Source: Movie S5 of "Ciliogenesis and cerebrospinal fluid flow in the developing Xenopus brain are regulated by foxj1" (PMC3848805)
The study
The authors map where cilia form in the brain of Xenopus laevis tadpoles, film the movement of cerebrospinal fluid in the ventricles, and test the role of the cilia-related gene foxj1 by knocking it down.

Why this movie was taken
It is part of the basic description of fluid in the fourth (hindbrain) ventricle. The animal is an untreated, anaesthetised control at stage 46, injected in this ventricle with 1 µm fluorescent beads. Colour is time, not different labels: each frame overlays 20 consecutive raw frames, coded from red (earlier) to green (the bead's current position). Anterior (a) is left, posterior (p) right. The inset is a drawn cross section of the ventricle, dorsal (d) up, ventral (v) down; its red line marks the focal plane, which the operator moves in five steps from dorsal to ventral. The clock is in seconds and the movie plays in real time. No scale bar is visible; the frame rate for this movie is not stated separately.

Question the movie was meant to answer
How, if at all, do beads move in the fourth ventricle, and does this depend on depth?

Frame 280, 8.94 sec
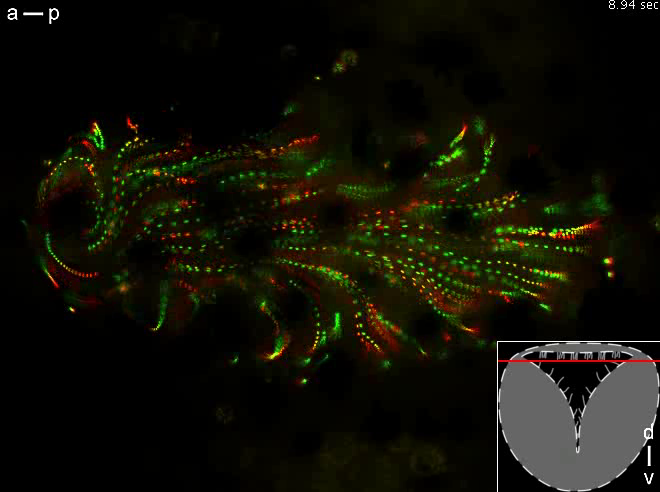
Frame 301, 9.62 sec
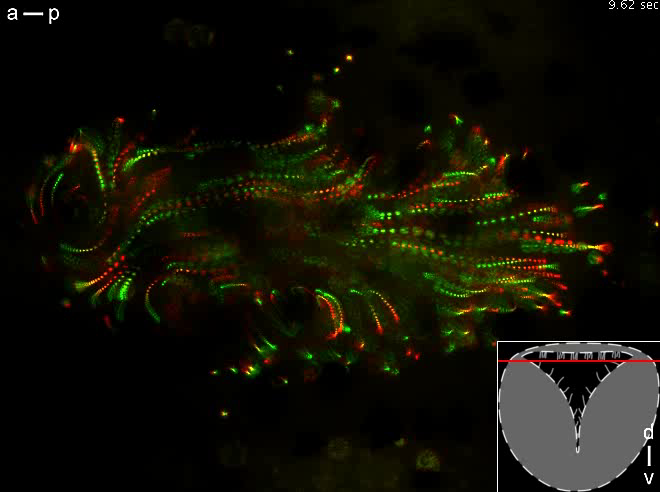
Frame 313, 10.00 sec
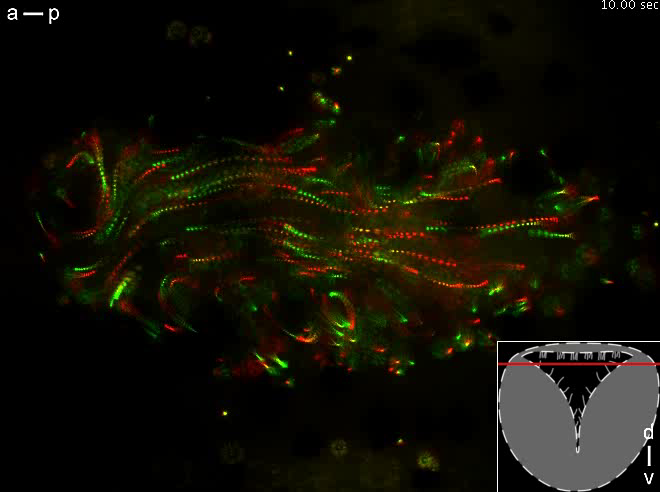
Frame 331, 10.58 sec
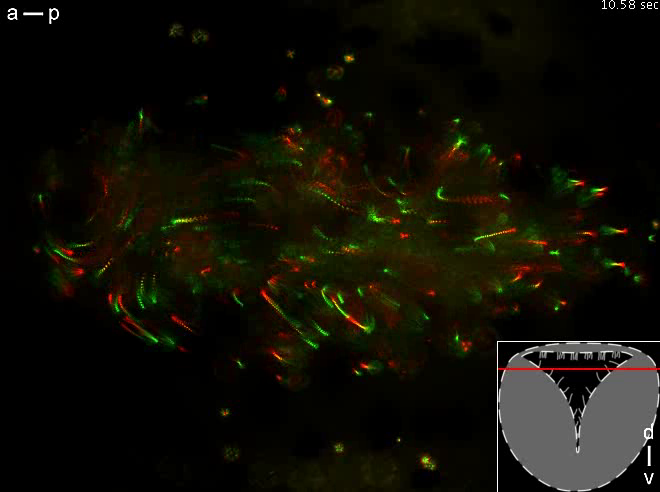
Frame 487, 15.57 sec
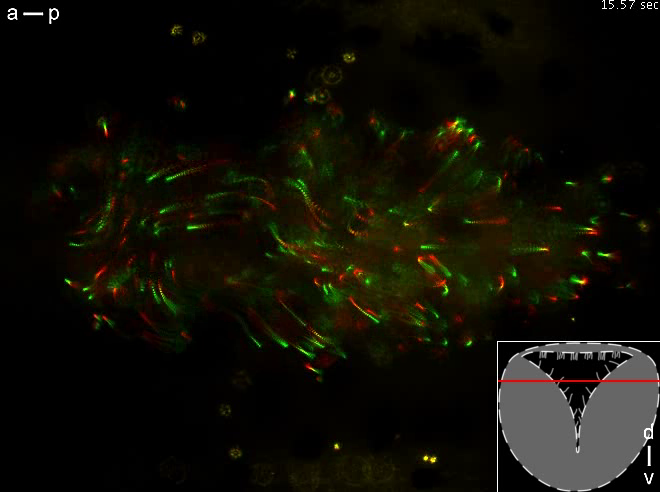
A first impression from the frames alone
Intermediate fluid runs posteriorward on one side and anteriorward on the other for several seconds. Seen: side B beads run obliquely outward and posteriorward in near-parallel files (frames 331, 388, 423, 494), while many side A and midline beads run outward and anteriorward. The split survives several bead turnovers, so it is not a brief reversal. Inference: a tilted animal would let a flat focal plane cut the return layer on one side and the roof layer on the other. A real left-right difference in roof or wall ciliary drive would look the same. If real, the fourth ventricle would have a horizontal swirl on top of its vertical overturning.

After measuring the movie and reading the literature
Brain fluid runs opposite ways, left versus right
Midway down the hindbrain fluid space of one tadpole, fluid in the front and middle parts ran backward on one side and forward on the other for about five seconds, apparently because the switch from forward to backward flow lay shallower on one side.

In tadpoles, cilia on the hindbrain roof push fluid forward and it returns backward below. The first reader saw that, midway between these layers, the two sides disagree. In this one animal they do. On side B (image bottom) 91% of streaks run posteriorly, on side A 16%, with the same sign in eight of eight time blocks. A second estimator agrees, and both find mirror symmetry in the deeper planes. The split covers the front and middle of the ventricle, not the rear third.

Each side turns once as focus descends: B in the first descent after the roof plane, A in the next. Stuck beads show that the drawn focus line lags and that A's turn coincides with real refocusing. A depth offset therefore fits better than a change in time or a swirl through the whole depth, although a single descending pass cannot separate depth from time completely.

Several tests cannot be run: no other movie films this depth, mounting angle is unknown, and this animal's roof and cilia were not imaged. Tilt can be tested indirectly. It needs side B raised, so that B objects focus earlier by roughly 42-57 schematic units. Ten stuck beads, corrected for position, put B deeper by 6.1 +/- 1.6. Without correction for body position, two B beads do focus before two A beads, which favours tilt. The beads are few and need not follow the roof.

What sets the offset is unknown. A roof stream skewed toward A is favoured by stronger forward roof flow on A in four of four windows in each of two front and middle regions, but not farther back (one of four), and the midline stream shows no clear sideways drift. Also, mid-depth flow on A does not resemble roof flow. An uneven roof is a serious alternative; a control section shows a dipping roof.

The paper reports the vertical turnover and changing direction in medial planes, but I found no side comparison. Figure 5F shows uneven anterior roof flow without comment. Mogi and colleagues reported left-right biased third-ventricle flow in older tadpoles, and only dorsal-ventral layering in the fourth. What remains new is one case in another ventricle.

A real depth difference without whole-body tilt: about 65% (skewed stream 45, uneven roof 20). Tilt 20%, disturbance 10%, whole-depth swirl 5%. Level-mounted animals, with left and right recorded, imaged through depth in both directions would decide.

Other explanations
1. Tilted animal (about 20%). For: gives a side-to-side depth difference, leaves a deep uniform layer symmetric, and mounting angle is unreported. One uncontrolled comparison also favours it: B(336,459) and B(428,459), 210 px from the midline, focus at z 378 and 376, before A(178,29) and A(200,37), 220 and 212 px, at 385 and 386; these differ in position along the body.
Against: with distance from midline and body position included, 10 stuck beads (4 A, 6 B) put side B deeper by 6.1 +/- 1.6 z units (4.9 +/- 3.7 without body position). Tilt requires B shallower, by roughly 42-57 units. Activity centroid at x 200-300 stays at y 246-251 through all plateaus; elsewhere it moves up to about 16 px without steady drift.
Limits: few beads, tissue layer unknown, schematic z units, a linear correction for the lagging line, one crowded bead dropped, roof assumed parallel to outer tissue.

2. Uneven or sagging roof without body tilt (about 20%, inside the 65%). Figure S3 B'''' shows a coMO hindbrain roof dipping at the midline with shallow side horns. Not testable here.

3. Individual disturbance by injection, stuck beads or coverslip (about 10%). Against: ordered flow and symmetry below. Not tested.

4. Swirl through the whole depth (about 5%). Against: absent in deeper planes and the rear.

5. Colour-code or splice artefact: rejected; same rule gives symmetric flow elsewhere, no repeated kept frames.

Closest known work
Nearest, opened: PMC3350447, Mogi 2012, albino Xenopus. Left-right biased bead flow in the THIRD ventricle at stages 47-49 (entry left 41%, right 20%, n=467; clockwise 41%, counterclockwise 13%, n=479). In the FOURTH ventricle only a dorsal-ventral difference (n=27). At stage 46 the left-right differences in flow into the third ventricle were absent (n=21). Same: animal, beads, layers, individual side bias. Left as new: a side difference in the fourth ventricle, at stage 46, in turnover depth, in one animal.

PMC7731788 and PMC6470164 (opened by word search): tadpole optical coherence tomography, flow mapped mainly mid-sagittally; no left-right fourth-ventricle comparison in the passages read. PMC4915066 (opened by word search; zebrafish): hits only in references. PMC7017332 and PMC11870595: listings only, not opened.

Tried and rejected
Melanophore sharpness as tilt gauge: too noisy. Bead A(322,95): crowded and non-monotonic, dropped. Inset line as true depth: lags real focus. A's turn as a spontaneous reversal: less likely, since beads show refocusing from about 517. Sideways bow of the roof stream at the midline: seen by eye, not confirmed by measurement. Roof-plane streak percentages: weak, dotted streaks fragment. Movie S6: viewed, uninformative.

